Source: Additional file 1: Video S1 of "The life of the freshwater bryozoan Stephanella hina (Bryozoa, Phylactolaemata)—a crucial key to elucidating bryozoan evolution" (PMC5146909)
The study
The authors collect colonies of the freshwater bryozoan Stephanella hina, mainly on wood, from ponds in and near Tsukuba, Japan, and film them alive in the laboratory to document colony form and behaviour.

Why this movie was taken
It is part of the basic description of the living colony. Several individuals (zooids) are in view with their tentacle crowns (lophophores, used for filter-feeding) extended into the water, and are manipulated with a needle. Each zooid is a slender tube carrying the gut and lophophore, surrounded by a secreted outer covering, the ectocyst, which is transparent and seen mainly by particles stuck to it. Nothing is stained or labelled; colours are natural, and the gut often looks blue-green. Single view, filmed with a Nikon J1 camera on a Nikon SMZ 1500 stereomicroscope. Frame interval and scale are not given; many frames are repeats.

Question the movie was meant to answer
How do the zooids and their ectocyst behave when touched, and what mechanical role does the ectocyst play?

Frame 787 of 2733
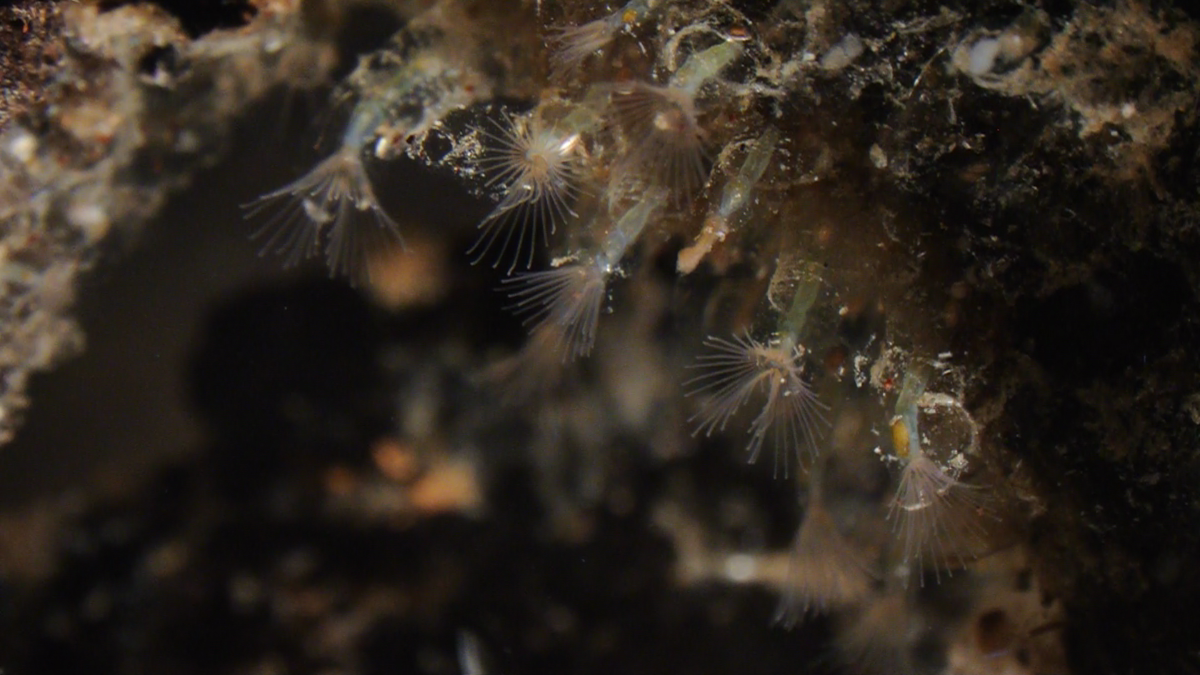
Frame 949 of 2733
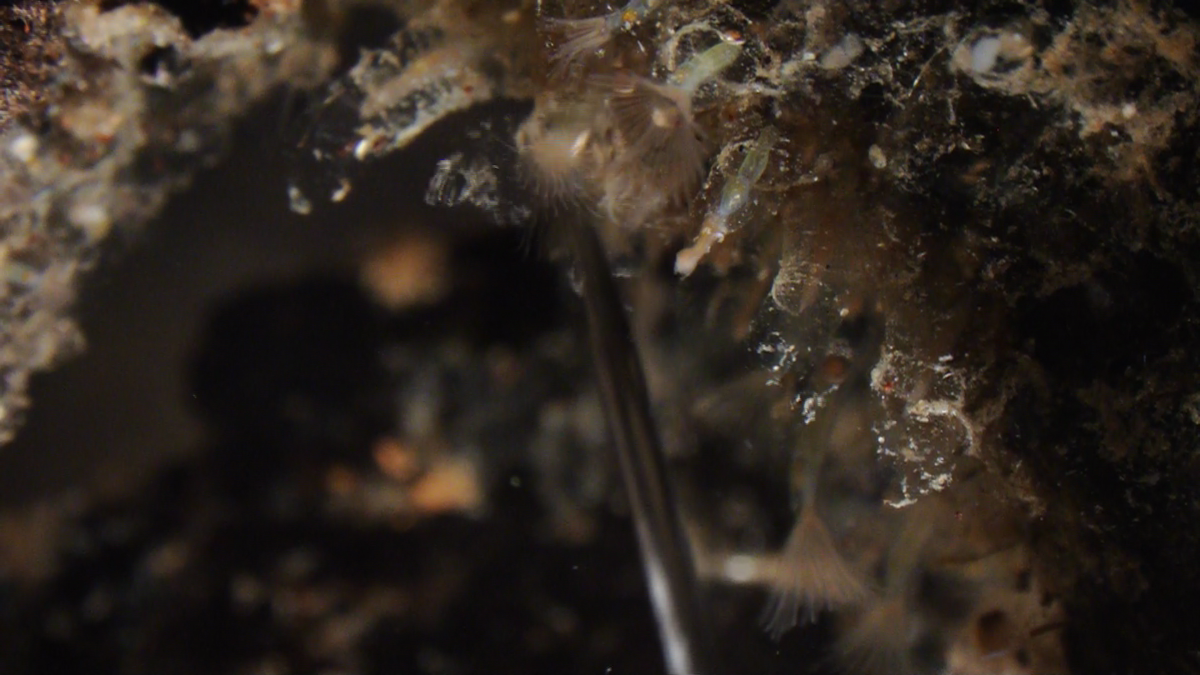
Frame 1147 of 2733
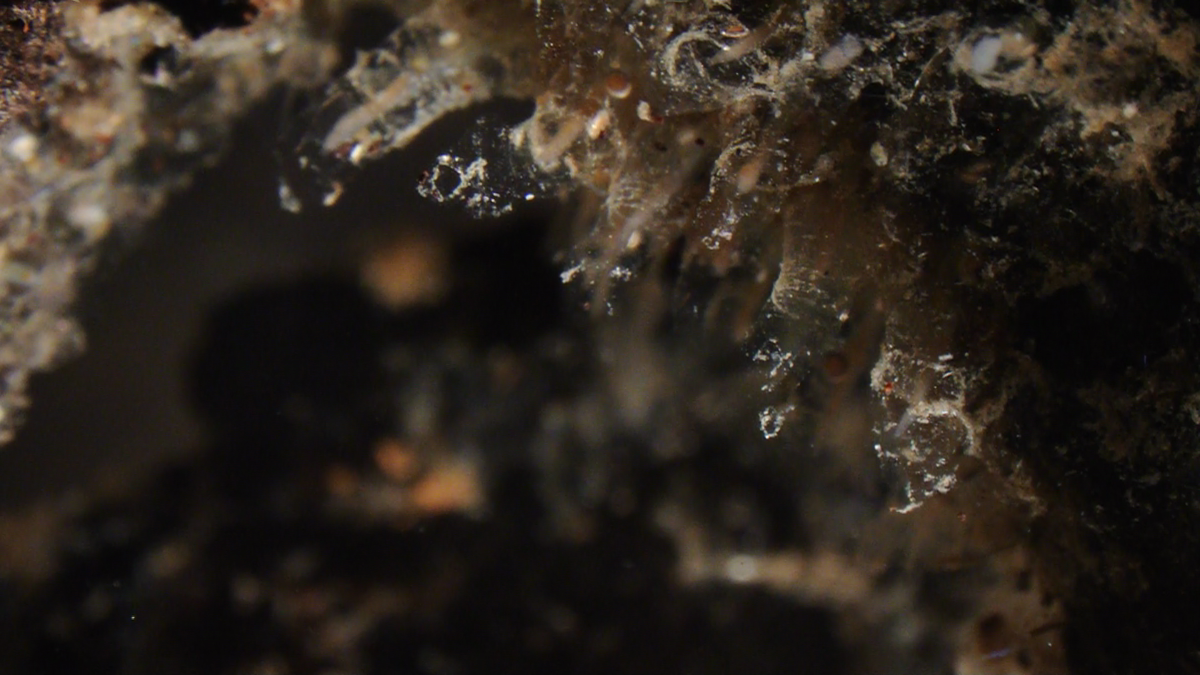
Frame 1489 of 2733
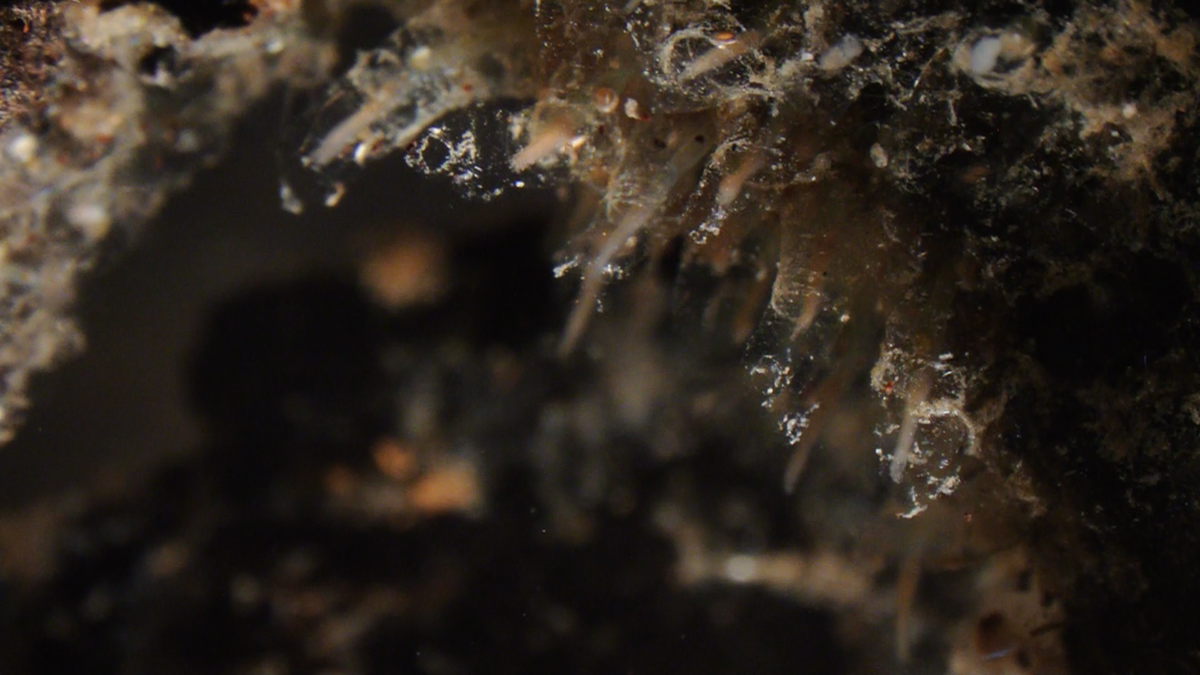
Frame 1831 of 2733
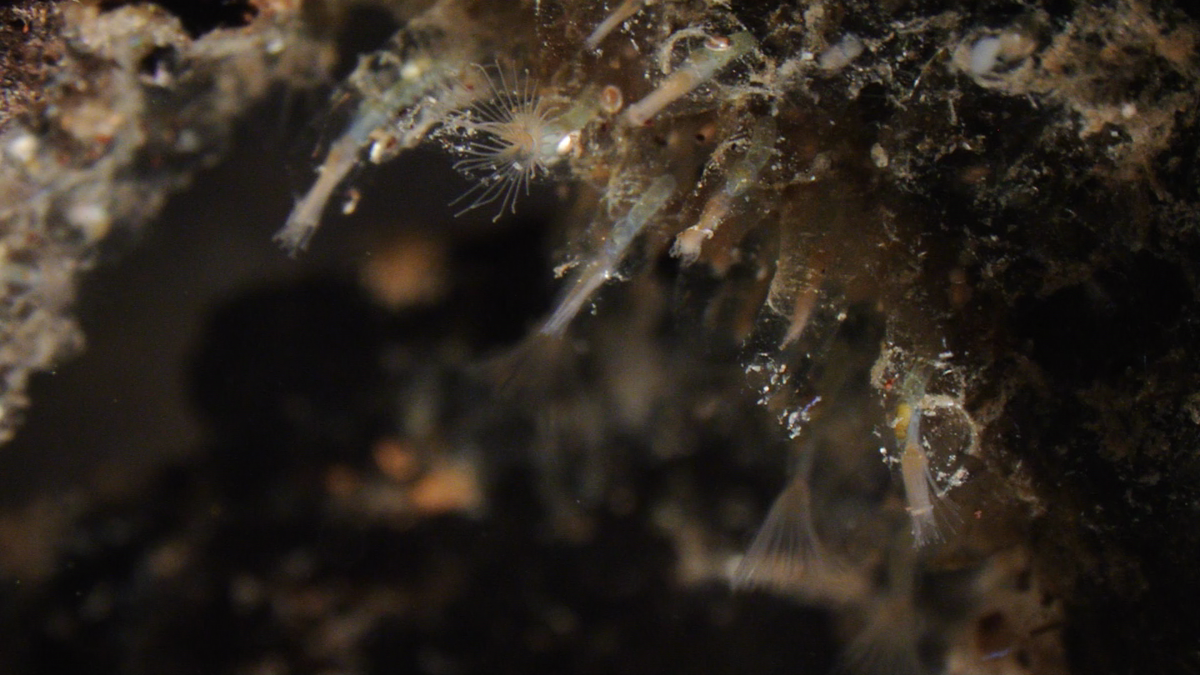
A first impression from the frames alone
The emptied sleeve holds its two marker grains at nearly full extended reach after the polypide has gone. Frames: two pale lumps lie among or just beside the outermost crown's tentacles before the needle (469-859) and could pass for trapped food. After that zooid withdraws (937) the lumps hang in open water at almost the same place and stay there until the closed bundle passes them (about 1795). They are therefore probably stuck to transparent ectocyst near the sleeve mouth, acting as natural position markers. Inference: this sleeve neither followed the retracting animal nor recoiled, so it keeps close to its working length without internal pressure. This is more specific than my notes, which described crumpled sleeves. It bears on the mechanical question because a sleeve that does not shorten could serve as a fixed outer frame for retraction. Gravity direction is unknown and the grains could be nearly buoyant, so the load carried is unknown.

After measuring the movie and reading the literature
Empty jelly sleeve stays out after animal withdraws
When this freshwater bryozoan pulls back, its soft jelly tube stays nearly fully extended, although it swings aside and changes shape at the mouth, so the animal slides inside a tube that does not follow it.

Load, buoyancy, pressure and true three-dimensional length could not be tested in these films, so nothing below measures stiffness.

Stephanella lives in a transparent jelly tube seen mainly by the dirt stuck to it. The first reader saw two pale lumps among the tentacles of the outermost animal and argued that they sit on the tube's mouth, and that the tube neither followed the animal nor recoiled.

The main point holds. The lumps remain in open water at the end of a faint sheath after the crown disappears, while the wood stays within 1-2 px. Projected reach of the right-hand lump goes from about 154 to 166-170 px, and none of six assumed base points shows a loss. In all, 6 of 6 sleeves keep their mouths out: this one, three neighbours, one animal in Video S4 over two withdrawals and one in Video S7. Two of these were tracked and four read by eye.

The stronger claims fail. The needle hit this sleeve, pushed it about 75 px, and it sprang back, then settled about 35 px aside after drifting about 15 px beforehand. Its distal end changed shape: the distance between two particles fell about 23% and largely returned as the animal came out again with no needle near. In Video S4 the lip came 3-7% nearer the base in two of two cycles. So there is some recoil.

Whether the animal stretches the lip is uncertain. Every withdrawal followed needle contact, a single view cannot exclude tilt, and the third particle moved outward rather than the mouth moving in. One neighbour speaks against a general effect: its mouth looked wider when empty, and it regained reach before its animal returned. Mouth width in the named sleeve was not shown to recover.

The source paper already contains the core finding. It states that the body wall slides past an unattached tube, and its Figs. 6a and 7a show retracted animals with the empty tube standing beyond them. Its removal experiment places the retractor's support at the base, so the free tube as a fixed frame for retraction is unsupported. Later histology confirms a mostly unconnected, layered tube.

What remains new is a measurement of small movements in two tracked sleeves, with cause unknown. Two camera angles and withdrawals triggered without touching the sleeve would test it. Verdict: a real observation, overstated in detail and already illustrated by the authors.

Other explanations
1. Food or debris on tentacles: excluded, lumps remain after the crown leaves; about 1%. 
2. Lumps hang from a strand or background object: about 4%. A faint line runs up from G1 but matches the sheath edge, and G2 moves with the sleeve in the push. 
3. Camera drift: excluded; wood fixed to about 1-2 px. 
4. Held by adhesion to a neighbour: unlikely; the neighbour was knocked away at 951 and reach was kept. 
5. For the shape change only: out-of-plane tilt or needle-caused bending rather than real slackening, about 60%. For: needle contact in every withdrawal measured, G3 moves outward while G2 hardly does, width not shown to recover, and a neighbour's mouth looks wider, not narrower, when empty. Against: G2-G3 rises as the bundle passes with no needle, and a small drop occurs in 2 of 2 Video S4 cycles.

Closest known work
Nearest, opened: PMC5146909 (source), same species and same phenomenon in Figs. 6a, 7a and Video S7; what is left as new is only the measurement of tube movement and shape. 
PMC7654017 (opened by passages): S. hina histology; layered, mostly unconnected secreted tube; no tube mechanics in the passages read. 
PMC13171971 (opened by passages): restates the unattached ectocyst; no mechanics in the passages read. 
PMC4375521 (abstract opening only): polychaete traction on tube walls; analogous animal-in-tube problem, other phylum.

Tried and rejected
Results against my first reading: a right-hand neighbour's mouth looks wider, not narrower, when empty, and regains reach while still empty (by eye), so occupant tension is not needed there; another neighbour's mouth particles sag and shift about 40-80 px between 861 and 1016. Scripts that failed and were redone: checks (missing frame), 8 (memory), 30 (too small). Discarded: G1 after about 1796; Video S4 recovery; a check after 1324. Ideas rejected: trapped food, camera drift, adhesion to a neighbour, sleeve as load-bearing frame, mouth narrowing as a general effect. Order note: source text was first opened in a check, alongside the main tracking and before the other movies.

